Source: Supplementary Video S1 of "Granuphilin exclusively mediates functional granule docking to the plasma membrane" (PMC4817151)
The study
The authors made β-cell lines from granuphilin-knockout mice, put back fluorescent granuphilin with an adenovirus, and compared insulin granules with and without it near the plasma membrane. Granuphilin is a protein that binds Rab27a on secretory granules.

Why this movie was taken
It is part of the description of unstimulated cells, before the secretion experiments. Granuphilin-null mouse β cells express Insulin-Venus (granule cargo; green) and Kusabira-Orange-granuphilin (red); granules carrying both can look yellow. Cells are in low-glucose (2.8 mM) buffer. Imaging is by total internal reflection fluorescence microscopy, which lights only a thin layer next to the coverslip (calculated penetration depth 100 nm), so granules are seen at the cell's underside. It is a single merged panel; frames are about 103 ms apart, and the printed clock runs from 0 to 10.242 s. The white scale bar has no printed length. The channel colours are inferred from the paper's figures.

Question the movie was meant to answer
How do granuphilin-positive and granuphilin-negative insulin granules behave near the plasma membrane in resting cells?

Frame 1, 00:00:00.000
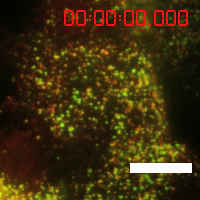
These β cells hold a reserve of insulin granules against the membrane on their underside, ready for a rise in glucose. Each granule packages insulin, here tagged with Venus, and carries Rab27a on its surface. Granuphilin binds Rab27a and, from other work, also binds syntaxin-1a with Munc18, tethering granules to the plasma membrane while restraining their fusion. Because the cells lack their own granuphilin, the Kusabira-Orange version is the only one present, so granules with and without it can be compared within one cell.

At 2.8 mM glucose, K-ATP channels should be mostly open, the membrane polarized and calcium entry low, so little fusion is expected. The central cell's underside is crowded with separate granules, all within roughly a hundred nanometres or so of the coverslip. Many carry both labels, in varying proportions; others show mainly Insulin-Venus and probably have little or no granuphilin. A few are granuphilin-dominant, perhaps because they hold little Venus cargo. The two kinds are intermingled, so granuphilin is not needed for a granule to get this close. Granule-poor patches may be where the membrane lifts off the glass or where other organelles lie. One frame cannot separate docked from passing granules; the coming seconds test whether granuphilin-positive ones stay put more.

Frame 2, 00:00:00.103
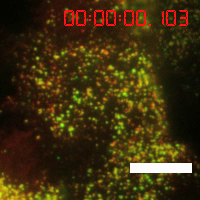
The resting cell's granules hold their places over this first tenth of a second. The same Insulin-Venus and granuphilin-bearing granules can be matched one for one, including the tight rows along the cell's edge and the bright, mainly Venus granules beside them. Small differences in brightness are no larger than flicker between frames. No granule clearly arrives, leaves, or flashes and vanishes as a fusing one might, which fits the low calcium entry expected at 2.8 mM glucose.

Granuphilin-poor granules are as still as granuphilin-positive ones so far, but that does not yet show that both are tethered. A granule hemmed in by cortical actin and crowded cytoplasm would probably diffuse only tens of nanometres in this time, too little to see here. Even a motor-driven granule moving at about a micrometre per second would shift only about 100 nm. Separating tethered from loosely caged granules needs seconds of tracking.

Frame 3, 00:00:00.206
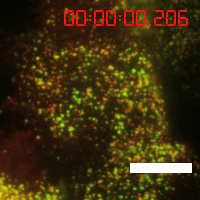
The resting cell's granules have still not visibly rearranged after 0.2 s. The bright, mainly Insulin-Venus granules, the mixed ones and the rows along the cell's edge all keep their places and neighbours, and no granule clearly fuses, arrives or leaves.

Their steady brightness adds something about depth. The illumination falls to about a third over 100 nm, so a bright granule pulling even several tens of nanometres away from the membrane should dim noticeably, and none clearly does. The bright granules of both kinds are therefore holding their height as well as their position, as expected if tethers or the cortical actin mesh confine them. The fainter granules, including those in the neighbouring cell, vary a little, but no more than noise would allow, so they cannot be called mobile. The interval is still too short to tell whether granuphilin makes a granule stay longer.

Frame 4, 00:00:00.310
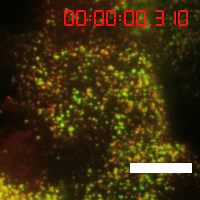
The resting cell's granules remain in place at 0.3 s. The mainly Insulin-Venus granules, the mixed ones and the rows along the cell's edge all match the previous frame, and only the faint granules, chiefly in the neighbouring cell, vary by about the level of noise.

Each bright granule also keeps its balance of Insulin-Venus and granuphilin. No granuphilin-poor granule visibly gains the protein and no positive one loses it, so granuphilin does not turn over noticeably on this timescale, though slower exchange with the cytosol remains possible.

No granule brightens and then spreads or vanishes, as might be expected if fusion neutralised its acidic lumen, relieved Venus quenching and released the cargo. Resting fusion is rare, so its absence over 0.3 s is weak evidence, and says nothing yet about whether granuphilin restrains it.

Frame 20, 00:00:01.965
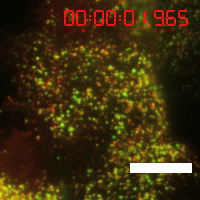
The resting cell keeps nearly all its bright granules in place for another 1.65 s (about 98% can still be matched), while two faint ones show that the membrane layer is not closed. The mainly Insulin-Venus granules, the mixed ones and the paired rows along the cell's edge keep their neighbours and label balance. At about a micrometre per second a motor-driven granule would have gone more than a micrometre, so these are probably tethered or tightly caged.

Between about 0.7 and 1.2 s a granule with both labels brightens beside a mixed cluster at the rim of a granule-poor patch, then holds steady. Both signals rise together, as when a granule carrying granuphilin moves up to the membrane. Nearby, a punctum with Venus and little visible granuphilin appears at about 0.3-0.6 s, flickers and has nearly faded again, as if loosely held.

Many granuphilin-poor granules do stay put, so granuphilin is probably not the only restraint; in other work exophilin-8 anchors granules in cortical actin (PMC9988257). I see no flash like fusion.

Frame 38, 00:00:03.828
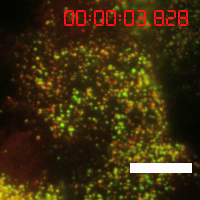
The resting cell still holds most of its bright granules in place after 3.8 s, and a few Venus-rich puncta account for much of the visible change. Across the tracked granules, displacement grows with time but much less than in proportion to it. The typical displacement over 3 s is only a small fraction of a granule's imaged width, which points to confinement rather than free diffusion.

In the granule-sparse middle of the cell, a Venus-rich punctum leaves its place at about 3 s. The flickering Venus-only punctum near the lower cluster is back by about 2.3 s and is now steadier. A brief Venus signal also appears and fades at one spot in about 0.5 s, around 2.9 s. It could be a granule dipping in and out of the illuminated layer; a small fusion can't be excluded, but no bright granule was there to lose its cargo.

In the neighbouring cell a mainly Venus punctum appears at about 2.5-2.8 s and persists, probably a granule reaching the membrane layer. Bright granuphilin-poor granules elsewhere are still held, although low levels of granuphilin could remain on them.

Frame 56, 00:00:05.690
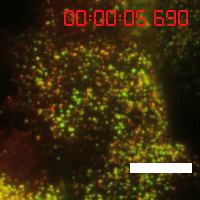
The resting cell keeps most of its membrane-side granules in place through 5.7 s, so they are resident rather than visiting. About 94% of the brighter Venus puncta present at the start can still be matched; if every miss were a departure, the average stay would be roughly a minute and a half. The movie is therefore probably too short to reveal a moderate effect of granuphilin on residence time.

The exceptions in this interval are mostly Venus-rich. The displaced punctum in the sparse middle of the cell disappears by about 5 s. Another, in the dense lower part of the cell, is lost over about 0.3 s near 4.5 s, without a flash. Around 5.1-5.5 s a hazy Venus patch brightens, slides more than a granule's width and fades. Its sliding suggests a fast-moving granule not fully at the membrane more than a fusion in place.

The paired rows keep their neighbours, though the outer row already leans a little. In the neighbouring cell the mainly Venus punctum stays where it appeared.

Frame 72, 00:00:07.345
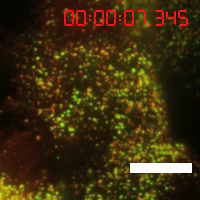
The resting cell's crowd of granules stays put while a few individuals move, up and down as well as sideways. A punctum with Insulin-Venus and little visible granuphilin, near the lower cluster, blinks at about 6 s. By 7.3 s it has travelled roughly one and a half granule widths into a gap between brighter granules. This is the clearest sideways journey in this cell so far, and it suits a granule not tethered by granuphilin.

Inward of the paired rows, one of the brightest Venus-rich granules dims gradually from about 6.1 s, and its granuphilin signal falls too. A loss spread over more than a second, with no flash or spreading cloud, fits slow withdrawal from the membrane better than fusion: retreating 100 nm would cut the signal by nearly two-thirds.

Granuphilin does not guarantee stillness, however. In the bright cell at the lower corner, a granule with strong signal from both labels holds still until about 6.8 s and then moves about its own width by 7.3 s. Two other granules with both labels brighten in place at about 6-6.6 s, probably by moving closer to the membrane.

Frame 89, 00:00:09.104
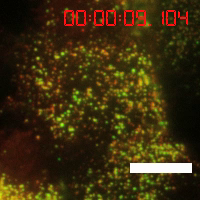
The resting cell still holds about 90% of its brighter granules at 9.1 s, while a small minority moves or changes depth. The granule that dimmed inward of the paired rows brightens again at about 7.6-8.0 s in the same place and recovers much of its signal. Most simply it withdrew and returned, which argues against its having fused; a replacement arriving at the same site is possible.

In the granule-poor patch, a lone Venus-rich punctum shifts by up to about its own width at around 8-8.5 s, then drifts part of the way back, as if exploring a loose cage. The Venus-only granule that had been travelling rests between its new neighbours.

At the cell's lower outer edge, Venus begins to brighten at about 8.1 s and is still rising a second later, with little change in granuphilin. Such a slow rise fits a granuphilin-poor granule approaching the membrane better than the sudden flash expected when fusion relieves acid quenching. Granuphilin-bearing granules change too: at the opposite side of the cell a mixed cluster brightens in both labels at about 8.6-9.0 s. The paired rows keep their neighbours, though the outer row leans more than at the start.

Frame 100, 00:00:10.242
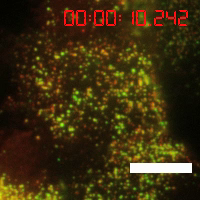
The resting cell ends the ten seconds with most of its membrane-side granules still in place: close to nine in ten of the brighter puncta, seen with either label, can be matched to the start. In the last 1.1 s the mixed granules, the bright Venus-rich ones and the paired rows keep their neighbours.

One clear departure stands out. The Venus-only granule that had moved between clusters fades out at about 9.4-9.7 s. It leaves no cloud and does not flash first, so it more probably slipped away from the membrane than fused. At the lower outer edge, the Venus signal peaks at about 9.4 s, dims slightly and persists, as for an arrived granule. In the densely granulated area below it, a spot brightens strongly in Venus and less in granuphilin over the last half second. It stays bright at the end, so arrival is likelier than a completed release. The lone punctum stays near its new position.

Both kinds of granule can therefore stay at the membrane for many seconds in low glucose, so visible granuphilin is not needed for simple immobility. Other Rab27a effectors, cortical actin or crowding probably hold the rest. Whether granuphilin lengthens residence or restrains fusion needs many more tracks, and stimulation.

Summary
Resting β cells hold insulin granules close to the membrane for later release. Granuphilin binds Rab27a on granules; other work shows that it also binds syntaxins in their closed form with Munc18, docking granules while restraining fusion (PMC10511056). Most bright granules, with and without evident granuphilin, keep their places: about 98% of the brighter Venus puncta are still matched at 3.8 s and close to nine in ten at 10.2 s. Their displacement grows much more slowly than free diffusion would allow, so they are probably tethered or caged.

A small minority changes throughout. A granule with both labels arrives at about 0.7-1.2 s. A Venus-only punctum appears within the first second, flickers, travels more than a granule's width at about 6-7.3 s and is gone by 9.7 s. A bright Venus-rich granule dims slowly from 6.1 s and largely recovers from about 7.6 s, so it probably withdrew and returned. Venus rises slowly at the lower outer edge from 8.1 s. A strongly double-labelled granule in another cell moves from about 6.8 s. No clear fusion flash was identifiable, as expected for low calcium entry in 2.8 mM glucose; two brief, faint Venus transients remain ambiguous.

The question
The movie answers partly. Granuphilin-positive and granuphilin-poor granules intermingle, and most of both kinds stay for ten seconds. Visible granuphilin is therefore not required for proximity or stillness, although low levels may go undetected. The longest sideways journey in the main cell is by a Venus-only granule, but granules with both labels also arrive and move. Across the tracked granules, label balance did not predict mobility, though colour in this compressed merge is too coarse for a strong test. Later papers from this field report that the original tracking found granuphilin-positive granules immobile and reluctant to fuse, and granuphilin-negative ones more mobile and fusion-prone (PMC10511056, PMC9988257). This one cell is compatible with that difference but does not establish it.

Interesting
First, granules here are much stiller than in a companion movie showing Insulin-Venus without visible granuphilin: over ten seconds 88% of the brighter puncta keep their place here against 69% there, and typical squared displacement over three seconds is about five times smaller. Granuphilin may immobilize the population. I am fairly sure of the difference but not of its cause, because the companion's condition is not stated here and its granules are sparser. Cells matched for granule density, with and without granuphilin, would test this.

Second, granules seem to move toward and away from the membrane without fusing: one dims over more than a second in both labels and recovers in the same place. Fusion in another of the paper's movies looks different, a sudden flash followed by loss. I am fairly confident that this is a reversible retreat, but a replacement granule is possible. A pH-sensitive cargo reporter with two-depth TIRF could decide.

Third, mobile Venus-rich puncta rest, hop and rest again in sparsely filled patches, as if passing between tethers or cages. Confidence is low, from two or three granules. Long tracking, comparing step sizes with local crowding, granuphilin level and actin, would test it.

